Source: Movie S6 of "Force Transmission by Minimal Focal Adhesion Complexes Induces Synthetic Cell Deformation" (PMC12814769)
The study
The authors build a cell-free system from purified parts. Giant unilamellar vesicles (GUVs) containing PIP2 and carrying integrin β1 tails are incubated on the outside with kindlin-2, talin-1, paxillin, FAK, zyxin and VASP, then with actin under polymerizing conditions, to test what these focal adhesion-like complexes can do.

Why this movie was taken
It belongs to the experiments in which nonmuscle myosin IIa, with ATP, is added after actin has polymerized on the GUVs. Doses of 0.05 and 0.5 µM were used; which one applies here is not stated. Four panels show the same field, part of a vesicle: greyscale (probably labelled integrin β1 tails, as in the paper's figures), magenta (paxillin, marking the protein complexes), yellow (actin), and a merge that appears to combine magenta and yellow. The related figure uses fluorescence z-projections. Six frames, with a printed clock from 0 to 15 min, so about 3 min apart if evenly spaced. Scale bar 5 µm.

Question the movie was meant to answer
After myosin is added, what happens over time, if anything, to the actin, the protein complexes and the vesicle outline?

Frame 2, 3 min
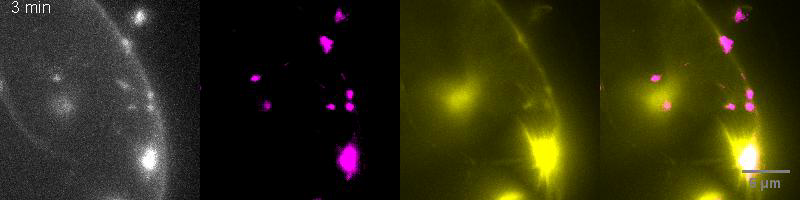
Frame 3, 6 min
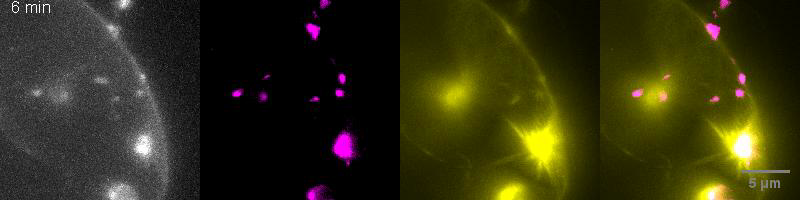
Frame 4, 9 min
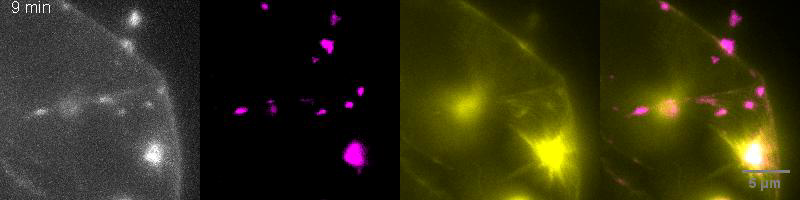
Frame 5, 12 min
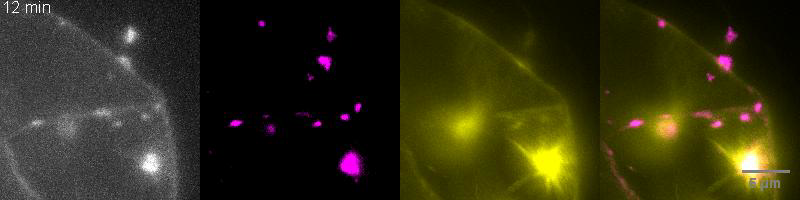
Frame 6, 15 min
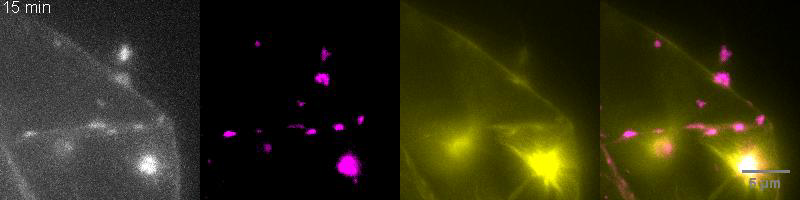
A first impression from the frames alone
The vesicle deforms like a thin crumpling shell, with flat facets, a sharp corner and a straight ridge. Seen: a smoothly curved outline at 6 min has become a flat stretch, an angular corner and a nearly straight crease at 9 min, and these sharpen to 15 min. Known: a bare fluid lipid membrane has no in-plane shear rigidity and does not normally keep straight creases and corners, whereas thin elastic sheets do. Inference: actin anchored by the complexes may have turned the membrane into a composite elastic shell, so complexes plus actin supply rigidity as well as force. Most of the change falls in one 3 min gap, so a buckling threshold is possible.

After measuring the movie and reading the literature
Actin-coated vesicle crumples into flat faces and creases
In both vesicles filmed with myosin, the round outline gradually gains flatter stretches, an outward corner and lasting creases; the authors already call this crumpling and folding, and whether the coat acts as a stiff shell was not tested.

What speaks against the finding comes first. The sudden change between 6 and 9 min is not real: this movie is a zoom of Movie S4, where curved creases exist at 0 min and an outward apex at 3 min, and where eccentricity, ridge length and outlined area change gradually. Part of this very crease is faint at 6 min. The decisive tests of a shell, which are stiffness, 3D shape and removal of actin, cannot be made from these movies, and there is no anchored-actin control in the myosin mixture without myosin.

The shapes are real. The vesicle carries integrin tails and adhesion proteins outside, with actin anchored to them. After myosin, the outline near the crease end bends by 30, 42 and 36 degrees at 9, 12 and 15 min against 13-20 degrees before. The crease is straight to within about 0.2 µm over some 14 µm and roughly doubles its actin contrast, although only 57-76% of columns fit and other creases in the vesicle are curved.

Counting vesicles rather than movies, 2 of 2 with myosin gain an outward corner at a crease end and lasting creases. In the low-dose vesicle S3 the tip measures 47-50 degrees from 9 min. The one no-myosin vesicle never exceeds 26 degrees in its 4 usable frames. S5 is a crop of S3 and adds nothing independent. Bright aggregates also make corners from the start, so only corners at crease ends are counted.

The authors report that the membrane crumples and folds where filaments connect condensates (Fig 4), and show vesicles before myosin (Fig 3) and without anchoring (Fig S5). They do not propose a shell. PMC6301914 already describes actin-coated vesicles crumpling like an elastic shell, continuously when motors are present. What remains new is the external coat held at adhesion-like condensates.

A contracting, partly elastic coat on a slack membrane is my preferred cause, but it is inferred. Tense cables on a fluid membrane are the main rival: actin gain and straightening suit cables, while the outward corners suit facets. The outline's inward turns could not be cleanly separated from aggregates, so that argument is weak. Osmotic deflation may contribute, because vesicles start slightly slack by design and myosin stock holds 60% sucrose and high salt.

This is a new example of a known kind, mostly described by its authors.

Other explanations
1. Tense actin cables on a still-fluid membrane, no shell needed (about 33%). For: the crease gains actin contrast and straightens from 9 to 15 min, condensates line up on it, and the paper places folds where filaments connect condensates. Against: a cable tightening over a bulging membrane should cut a notch, while the corner points outward. This argument is weak: inward turns of -31 to -60 deg also occur on S3 and S4 outlines at all times, not separated from aggregate edges, and projection hides ridge versus groove.
2. Osmotic deflation of the coated vesicle as main cause (about 10%; likely contributor). For: inner solution starts 5-10 mOsm/kg below outer; the myosin mixture adds 9 mM CPH and methylcellulose; myosin stock is in 60% sucrose and 600 mM KCl, so carried-over solute could rise with dose (inference; stock concentration and balancing not given). Against: unanchored-actin vesicles with myosin stay round in Fig S5, though slack bare vesicles can look round.
3. Rotation or focus revealing older creases (below 2%): whole-vesicle views show growth in place.
4. Display or splice artefact (below 1%): two channels agree and all 6 frames match S4.

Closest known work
Nearest opened: PMC6301914 (passages read), Adhesion of Active Cytoskeletal Vesicles. Anchored actin cortex inside lipid vesicles; under hyperosmotic deflation the shape is 'resembling a crumpling transition of an elastic shell', discontinuous without motors and continuous with 0.1 µM myosin. Same: membrane plus anchored actin crumples and is treated as a shear-elastic composite. Differs: actin inside, osmotic drive, different linkage. Left as new: a coat on the outside, held at focal-adhesion-like condensates, with outward corners at crease ends in 2 of 2 vesicles. Its continuous deformation with motors agrees with the gradual change here.
PMC11236970 (passages read): branched cortex 'behaves as an elastic sheet beneath the membrane' under myosin. Same: contraction and elastic coat. Differs: internal cortex, fluctuation spectra, no facets or lasting creases in the passages read.
PMC12139798 (word search only): internal actomyosin and blebs; no wrinkling or facet passages found.
PMC6018151 (abstract only): contractile actomyosin sheets without membrane buckle.
Ito et al. 2015, wrinkling of a lipid interface by actomyosin cortex: known only from a reference list, not opened.

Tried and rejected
First corner measure locked onto the bright external bead; replaced by a check. First whole outlines followed haze and debris; not used. S3 area and ridge values in a check are spoiled by rising haze (outlined area appears to grow) and not used. Counting all corners on whole outlines fails because bright aggregates give turns above 28 deg from 0 min, and the last S2 trace followed an inclusion. A notch test for cables was inconclusive. The 6-9 min threshold was tested and rejected. Searches for earlier actin-shell wrinkling work found no direct match; older work outside the open collection may exist.

